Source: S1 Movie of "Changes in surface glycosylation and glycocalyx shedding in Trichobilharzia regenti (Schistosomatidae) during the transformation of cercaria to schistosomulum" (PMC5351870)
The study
The authors examine the surface sugars of cercariae (the free-swimming larvae that invade duck skin) and of the next stage, the schistosomulum. They use lectins and antibodies, and test what linoleic acid, added lectins, a peptidase and peptidase inhibitors do to the larvae.

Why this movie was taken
It is part of the in vitro experiments on the penetration glands. Living cercariae on a microscope slide, at room temperature, were given linoleic acid, a skin fatty acid used as an artificial stimulus for gland secretion (0.1 µg/ml in the methods). Lithium carmine (1% aqueous) was then added; this pink-red dye has affinity for the content of the postacetabular penetration glands. Single-panel light microscopy, time-lapse, one frame every 30 s; the file repeats frames (about 42 distinct). No clock or scale bar is visible in the frames supplied, and the delay between stimulation and the first frame is not stated.

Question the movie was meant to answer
After stimulation, how does the cercaria behave, and where is the dye-stained material over time relative to its body?

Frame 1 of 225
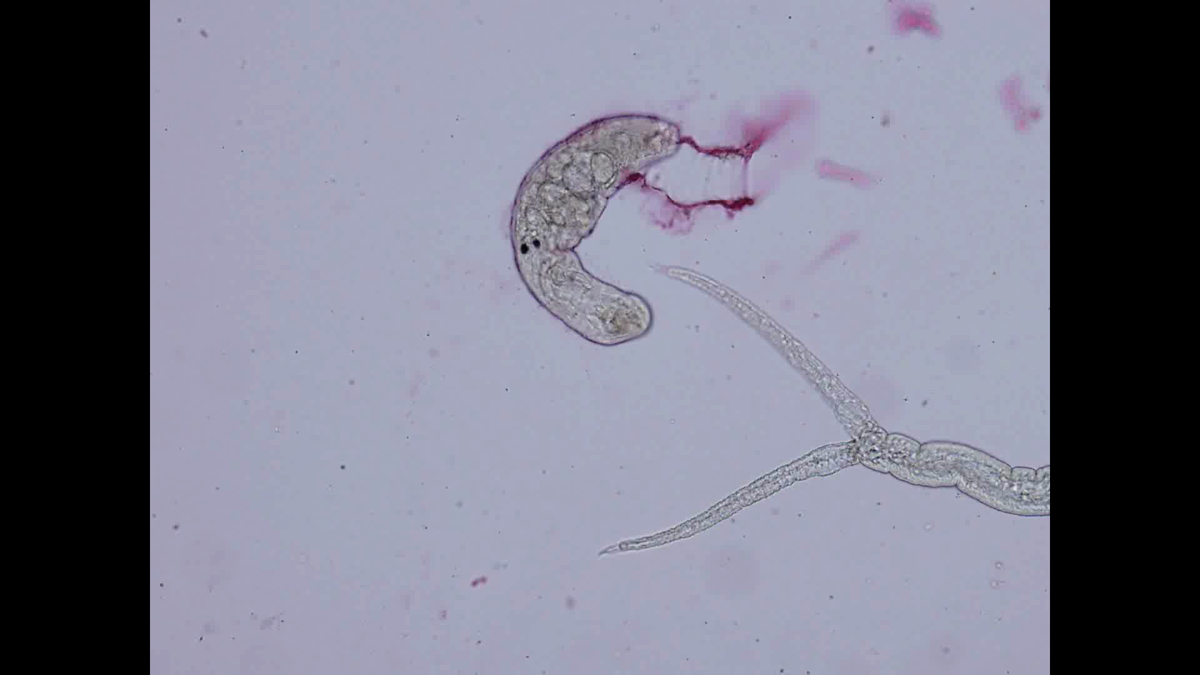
The *Trichobilharzia regenti* cercaria has a muscular body, built to enter duck skin, and a forked swimming tail that it sheds during invasion. In schistosome cercariae, circumacetabular and postacetabular gland cells send ducts forward to the head organ, and skin fatty acids are among the main triggers of release there in bird schistosomes (PMC3480016). The postacetabular glands are rich in carbohydrate and usually credited with the sticky mucus, but in this species they also hold a tissue-degrading enzyme, cathepsin B2 (PMC2625449), so their product is not mucus alone. Here linoleic acid replaces skin, and lithium carmine tracks the postacetabular product, testing where secretion goes once no host tissue receives it.

This larva has already responded. Its body is tailless and bent into a C. The paired pigmented eyespots lie mid-body; the large rounded cells on one side of them are probably penetration glands, making that half posterior, and the other end, with duct-like streaks leading to a granular tip, the head. Carmine-stained material is already outside, as two ropes, one meeting the presumed hind end and the other the concave flank just ahead of it, with loose clots nearby. Such cohesive strands suggest mucus pulled out as the larva moved. A stained rim also follows the body, so secretion may be coating the tegument, although direct dye binding to the surface is possible. The nearby forked tail is barely stained; its stem leaves the field, so its owner is unknown.

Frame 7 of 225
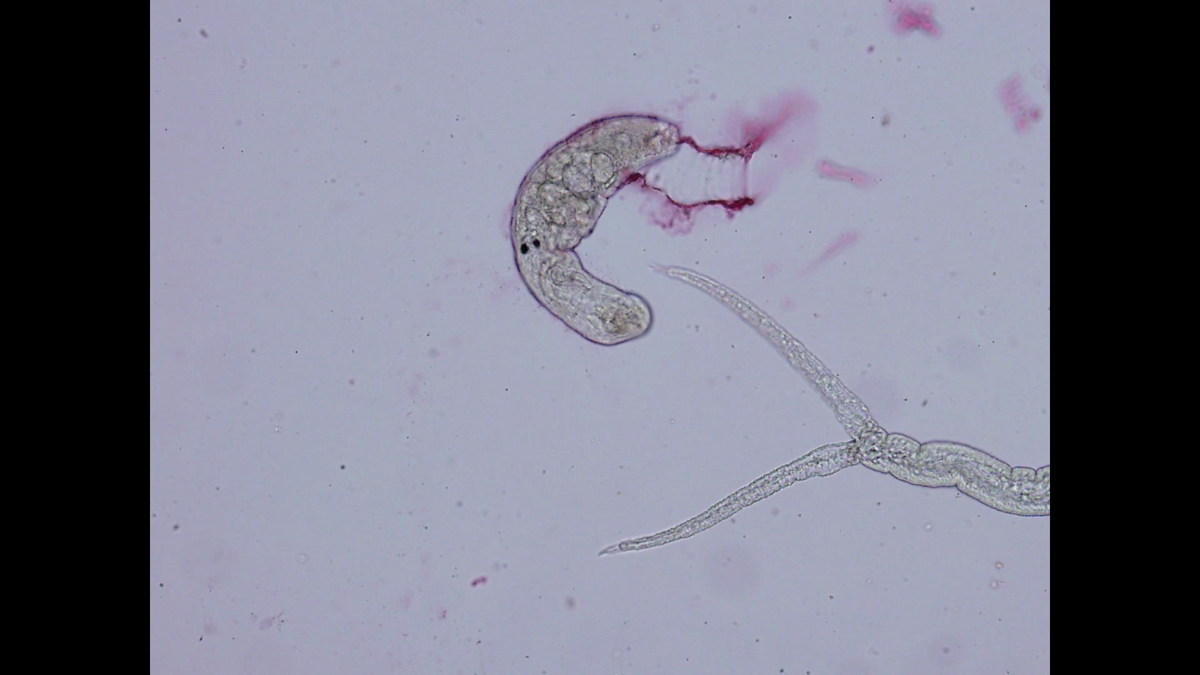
The larva and its secretion show no visible change here: the body keeps the same C-bend, and the carmine-stained ropes keep their attachments at the presumed hind end and the ventral bump. This does not show that the larva is paralysed or that secretion has stopped. The file repeats its images, so these frames probably cover a single exposure or at most one 30 s step.

The thin stained strand bridging the two ropes is also intact, which fits a cohesive, mucus-like gel but cannot yet test how long it lasts. Whether the glands are still emptying, and whether the stained rim along the tegument is growing, has to be judged from later, distinct time points.

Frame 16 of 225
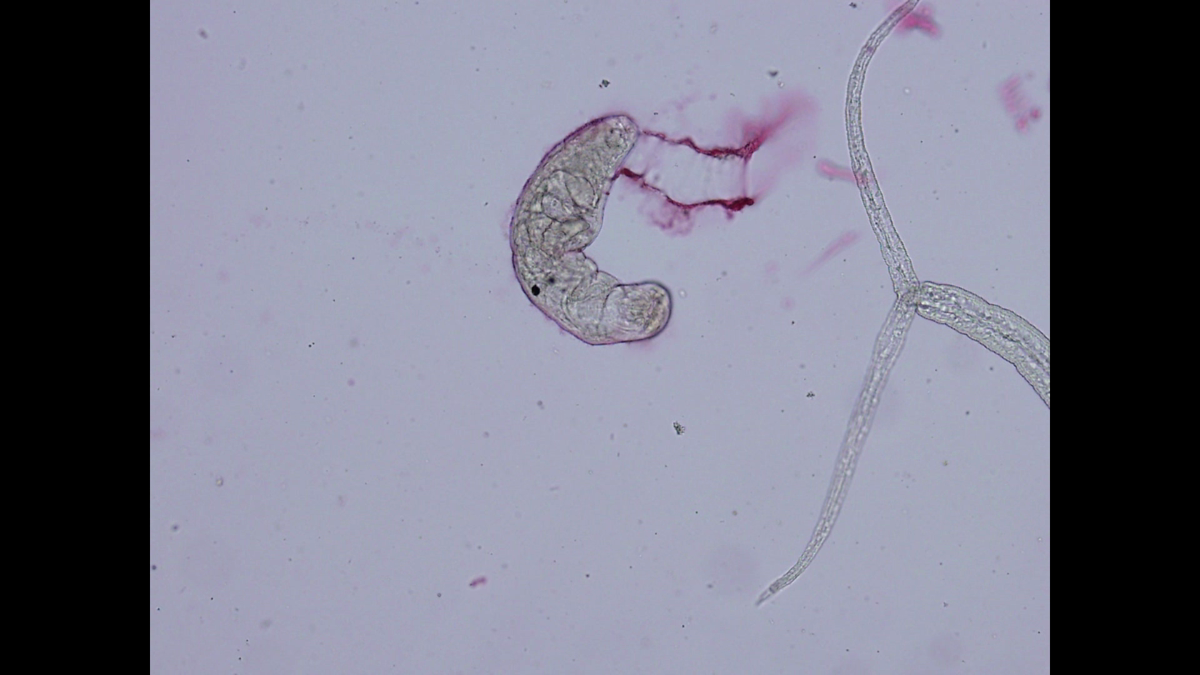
The larva is alive and slides forward as a whole. Its hind end and eyespots both advance along the C by about an eighth of the body length, and the head by a little less. The head is bent more sharply, folds ring the fore-body, and the large presumed gland cells look squeezed and rearranged, as expected when circular and longitudinal muscles reshape a soft body. The narrowed hind tip has left a gap behind it, bounded by the carmine-stained ropes and crossed by faint strands.

The ropes already present, their far ends and the loose clots have not moved, so the secretion is probably stuck to the slide while the larva pulls out of it. This supports the cohesive-gel reading. A faint stained wisp now lies right beside the head, where there was none before. It could be a trace of release, dye taken up by material left there, or drifting dye, so renewed secretion is possible but not shown.

The forked tail has swung away, and its folded stem is now smoother, suggesting its own muscle has relaxed or lengthened rather than only drifted. Schistosome tails can keep beating once shed, so this movement does not reveal its owner.

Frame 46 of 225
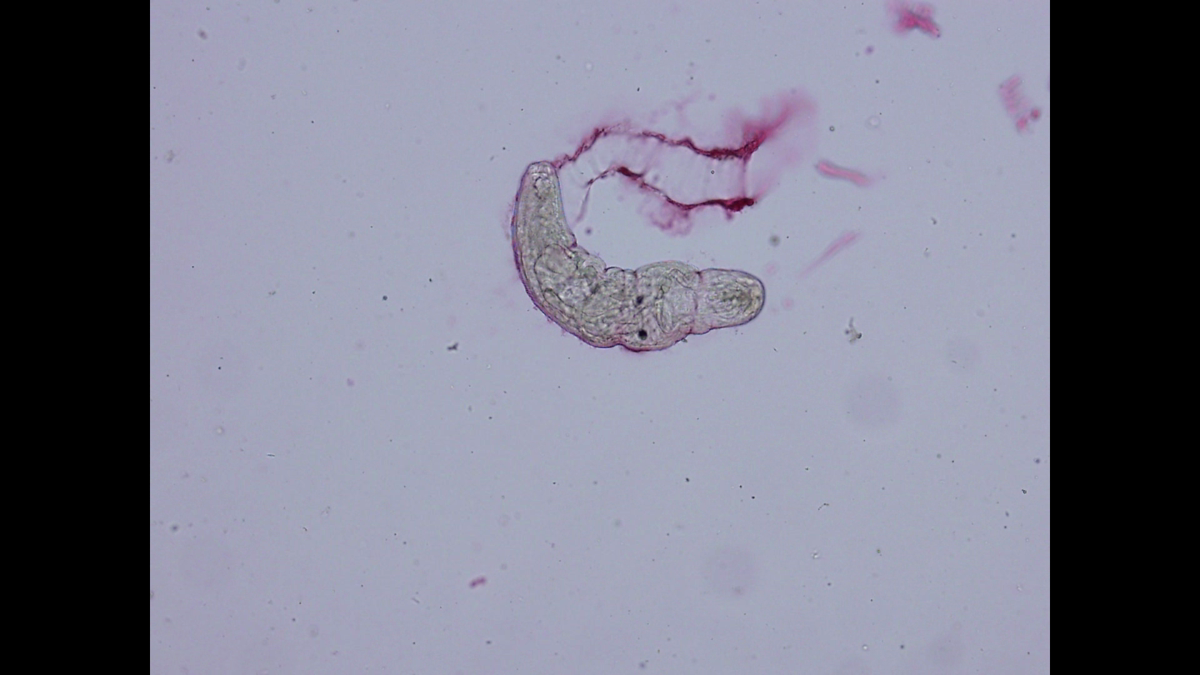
The larva is crawling forward out of its own stained coat. The head end lengthens first while the hind end moves much less; then the hind end is drawn after it, and both eyespots advance. This extend-then-pull sequence fits coordinated circular and longitudinal muscle activity.

Behind the larva, both carmine-stained ropes have lengthened along the former margins of its hind body, while their older parts stay fixed. They lie about a body width apart with faint cross-strands, so they are probably the edges of a collapsed sleeve peeling off the tegument. The ropes and the film between them also stain more deeply than before, though the larva has left them and a loose streak nearby has not changed. The vacated material is therefore probably still taking up dye, and deeper colour alone cannot be read as new secretion.

Secretion released at the head could be carried backward over the advancing body and left as this trail, but shed glycocalyx may contribute. No fresh plume leaves the head tip. However, the wisp first seen beside the head has stayed where it was and darkened while the head moved on, now forming a patch on the convex flank, so it was deposited rather than drifting. The tail has left the field, while the clot it overlay stayed behind.

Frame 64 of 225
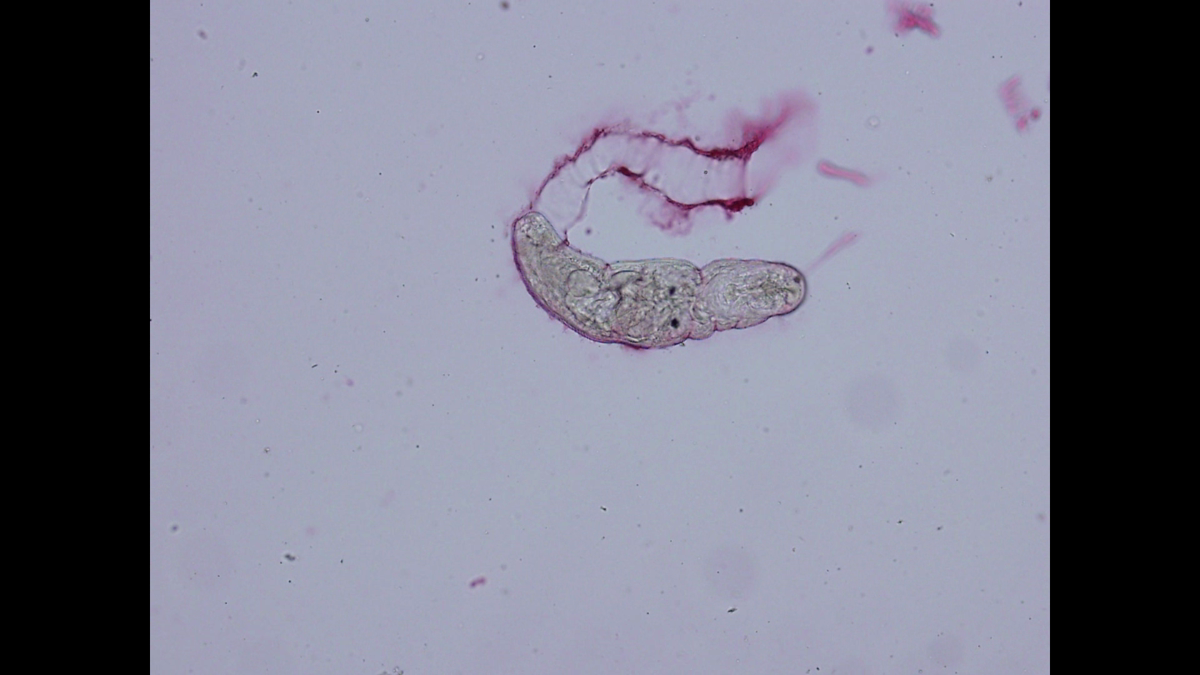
The larva is sliding forward through a stained covering that stays put, which strengthens the peeling-sleeve reading. Its head, eyespots and hind end have all advanced, yet stained landmarks hold their places: the patch on the convex flank, once level with the eyespots, now lies behind them. Both ropes have lengthened behind the hind end along the body's former margins, and the concave one now joins a stained point where the flank had been folded.

The stained groove ahead of the eyespots also stays fixed while the fore-body bulges and lengthens beyond it. It may be a tight band of the sleeve, perhaps its front rim, gripping the body, or a stationary ring of circular-muscle contraction against which the worm pushes; the two could act together.

The emerging fore-body carries little stain, and the streak it now touches was already there. The tube left behind lies on ground the body occupied at the start, so it may be earlier secretion, perhaps with shed glycocalyx. The groove is different: it lies about a sixth of a body length ahead of where the head tip was in the first frame. If it is coat, that part was either laid down as the head passed or carried forward on it, so release in small amounts may well be continuing.

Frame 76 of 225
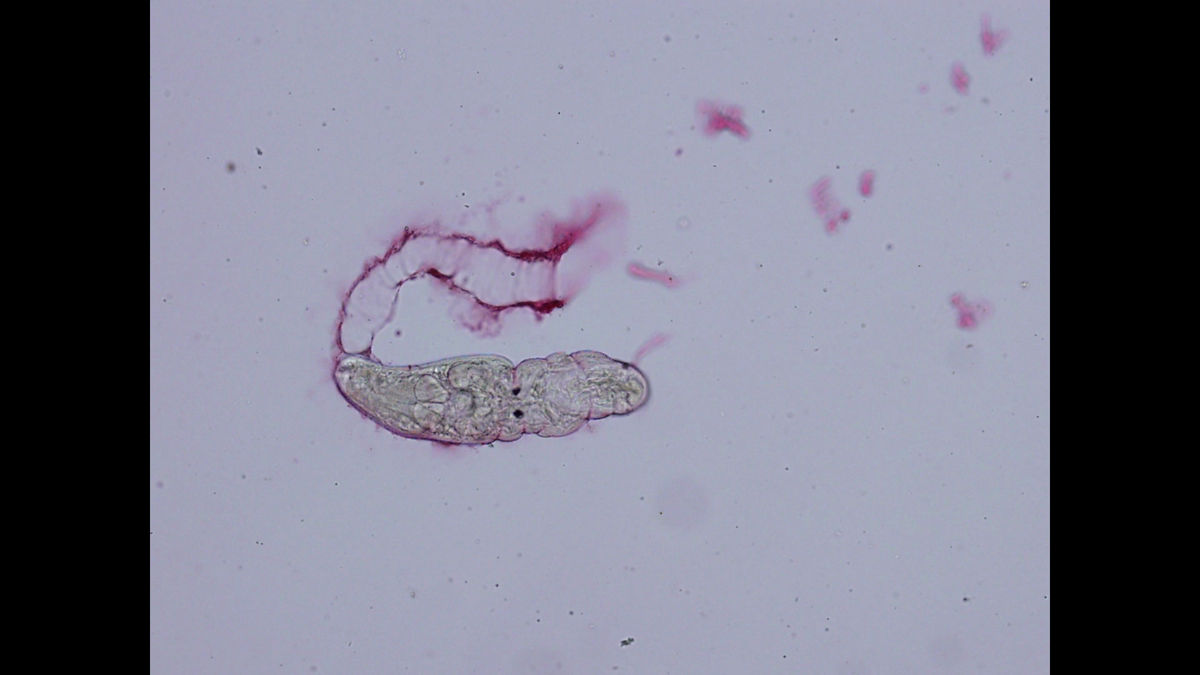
The larva is threading its body through a fixed, stained constriction. Measured against the clots and ropes, because the field was recentred, the groove that lay ahead of the eyespots has stayed put while head and eyespots advanced by similar distances, about a tenth of the body length. The eyespots now sit in it, pressed closer together, so internal tissue is being squeezed as it passes. A retrograde wave of circular-muscle contraction could also stay fixed against the slide, but the stain held in the groove makes a gripping band of sleeve somewhat more likely; muscle probably pushes against it. A fainter stained crease is now visible ahead of the groove, so the groove need not be the sleeve's front.

The hind end has slid further out of its old position and the posterior bend has largely straightened. Both ropes now reach its new position, still about a hind-body width apart and bridged there, while the convex-flank patch has not moved. This fits continued withdrawal from an anchored sleeve. The head has advanced against the existing streak, and no new plume is visible; a thin coat laid on as the head passes would be harder to see.

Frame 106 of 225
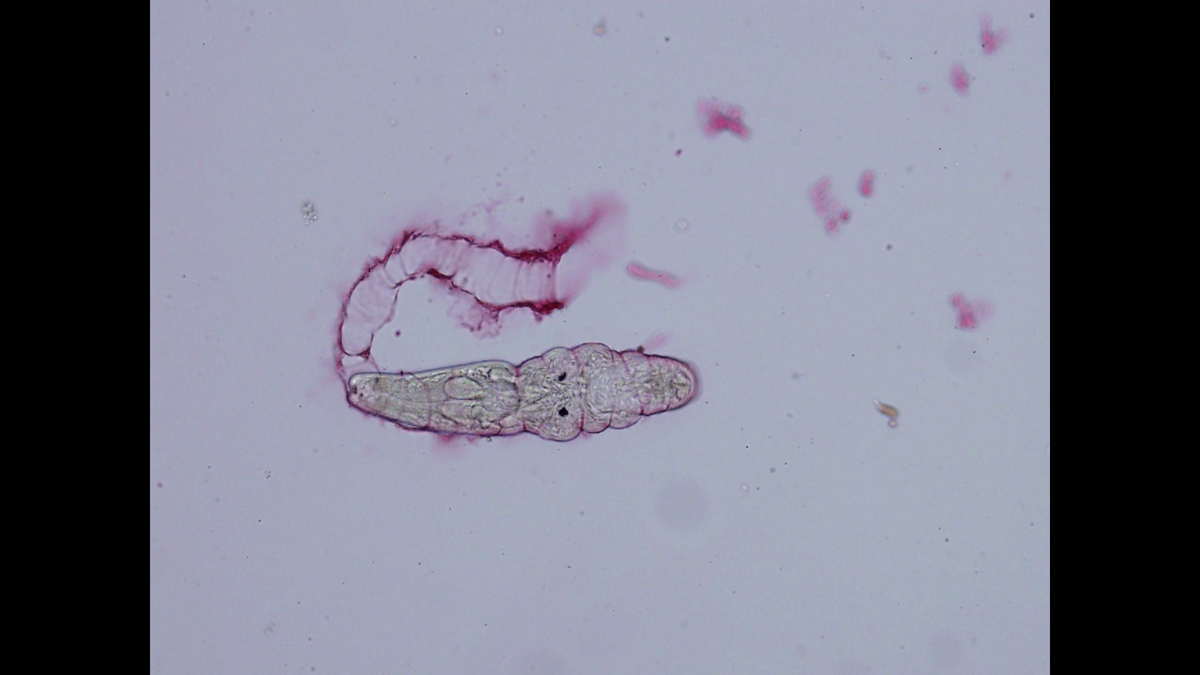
The larva has pushed its eyespot region through the stained constriction, and the tissue widens again beyond it. The paired eyespots, pinched together before, have moved well ahead of the groove and spread apart, while the groove keeps its place against the ropes and flank patch. This favours a gripping band of sleeve, though a stationary muscle contraction could still contribute. The large presumed gland cells, now elongated, are being drawn toward the same narrow point.

The fore-body advanced first and furthest; the hind end followed later and less, so the body is longer and the hind part slimmer. The cross-bridge behind the hind end stayed put, with fine new strands spanning the widening gap, as expected if sleeve is still peeling off.

Stained creases now ring the fore-body ahead of the groove. The one nearest the eyespots holds its place while they slide toward it, but the newest, nearer the head, still shifts a little with the body. Coat therefore seems to settle onto the slide soon after the head has passed. These creases lie on ground the larva had not reached at the start, so fresh release spreading over the surface is a good possibility. Shed surface coat is another, and continuing dye uptake, seen also in the empty tube, must darken some of them. No plume leaves the head, which has slid past the older streak.

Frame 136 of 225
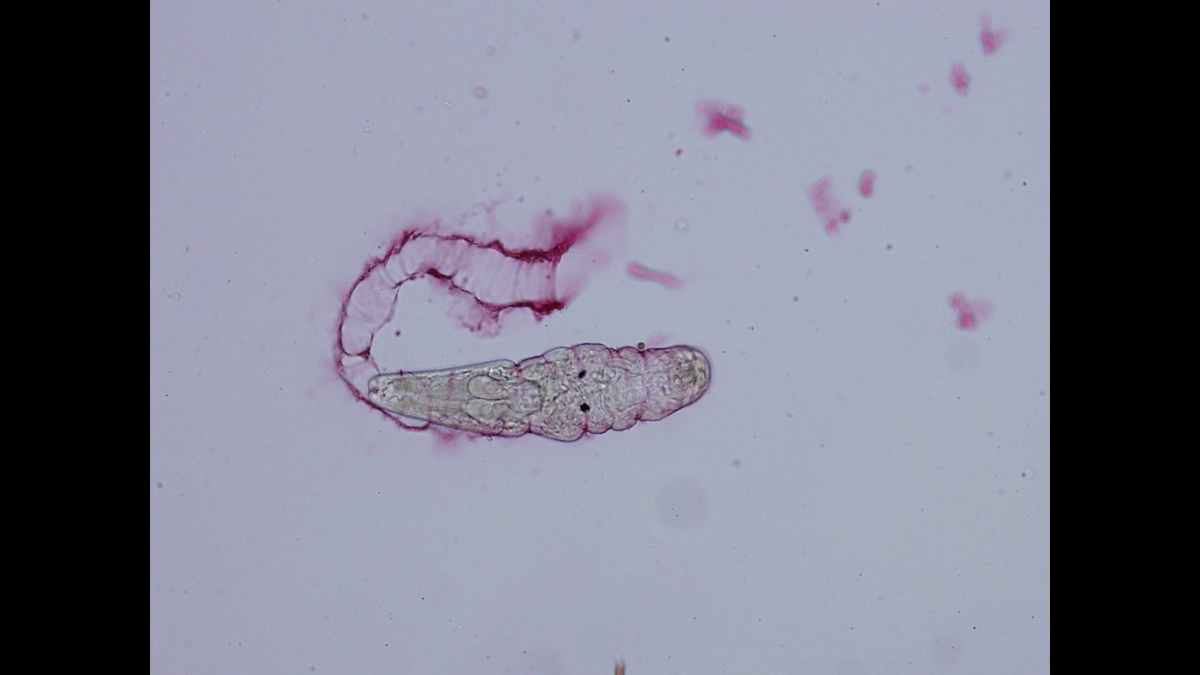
The larva has pulled its hind body forward inside the sleeve, then partly re-extended it. The hind end, eyespots and gland region first advance together, more than the head, so the body shortens and the head broadens, as longitudinal muscle contraction would do. The hind tip then slides part-way back while the eyespots hold their place and the head gains slightly. Progress is therefore probably ratchet-like, with the fore-body as the anchor.

The carmine-stained sleeve does not follow. Its convex wall now stands free of the narrowed hind flank, leaving a clear gap before rejoining the body at the fixed patch, which is good evidence for a separate covering. The groove also stays put as more tissue passes through.

Stained creases farther forward hold nearly the same positions while the eyespots advance, so they are probably additional sleeve folds, matching the cross-bands in the vacated part. The covering then extends well beyond the groove, nearly to the head. No plume leaves the head.

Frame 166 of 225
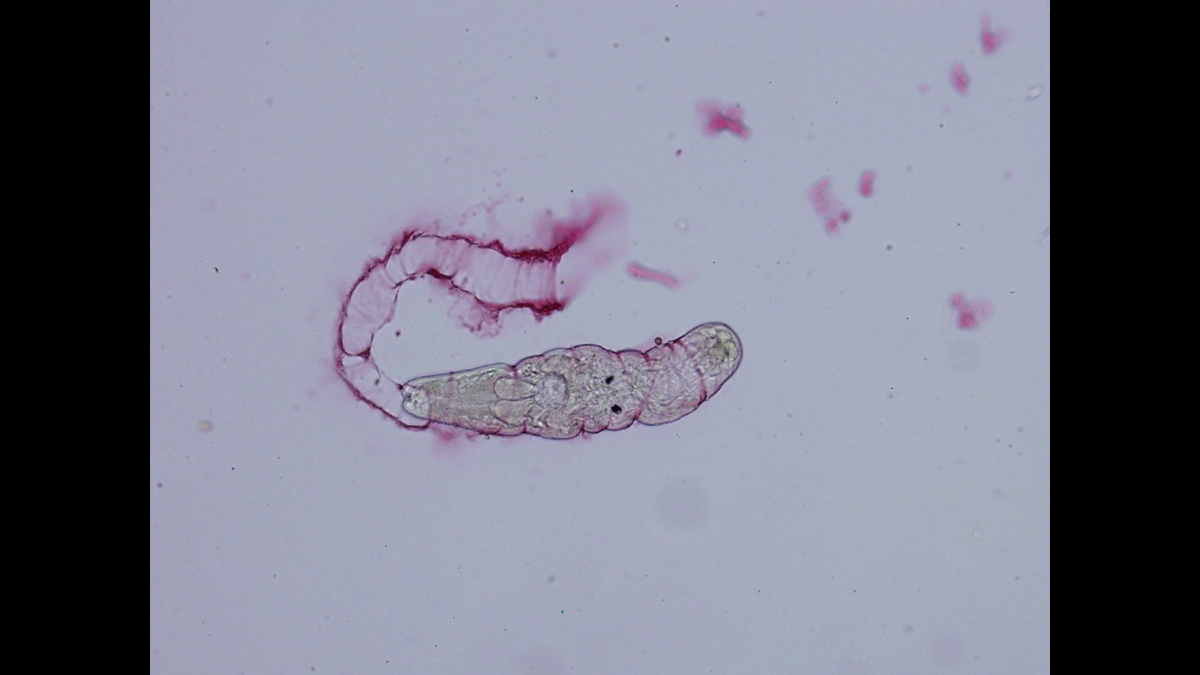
The larva has gained about a tenth of its body length by sliding through its sleeve. Hind end, eyespots and head finish with similar net gains, but unevenly: both ends advance first, then the eyespots catch up, consistent with local lengthening and shortening by body-wall muscle. No backslide is seen. The head then bends sideways, like a probing movement.

The groove stays fixed as the internal anatomy moves through it. A round, granular body, probably the ventral sucker, has cleared it, and the paired clear cells just behind have now reached it. In this species the postacetabular cells lie strictly behind the sucker, but the rear circumacetabular pair also reaches there (PMC3171358), so which gland these are is unsettled. The hind tip bulges behind a narrow stained neck, perhaps another sleeve fold.

A main crease ahead of the eyespots also keeps its place as they approach, strengthening the view that the covering extends beyond the groove. Finer stained creases now reach close behind the head, on ground the larva only recently entered. Coat is therefore probably still being added or carried forward there, though dye uptake may be what makes it visible. The vacated sleeve keeps its form, and no plume leaves the head.

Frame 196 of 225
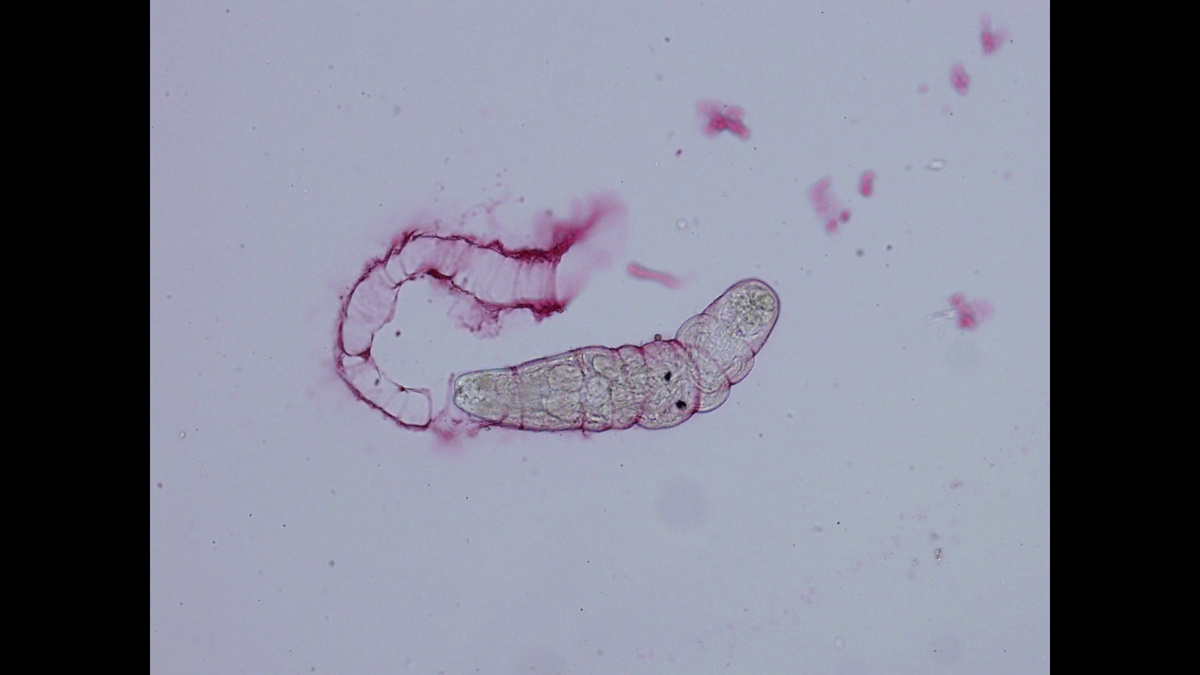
The larva has pulled its hind end clear of this stretch of sleeve, advancing about a sixth of its length in two successive steps, the second roughly two thirds of the first. Hind end, eyespots and head gain comparable distances, so the whole body travels rather than only stretching.

A thin carmine-stained band remains across the vacated tube where the stained neck had ringed the hind tip, and a second, which had circled the body a little farther forward, now stands free just behind the tip. This supports reading the neck as a sleeve fold and suggests how the older cross-bands formed. The main crease ahead of the eyespots also stays in place, and they have now passed it; the presumed gland cells have cleared the rear groove. Body-wall muscle alone could hardly leave bands behind, so a separate covering is now the stronger explanation.

Farther forward, a stationary stained crease forms a collar. The head pushes beyond it and bends, while fore-body tissue bulges into rounded folds. The collar is not the sleeve's front: one new stained crease appears beyond it with the first step and keeps its place, and another appears farther ahead with the second. The covering is thus growing forward about one fold per step, on ground the larva had not reached before. Thin secretion spread from the head would explain this, though shed surface coat is possible. No plume leaves the head.

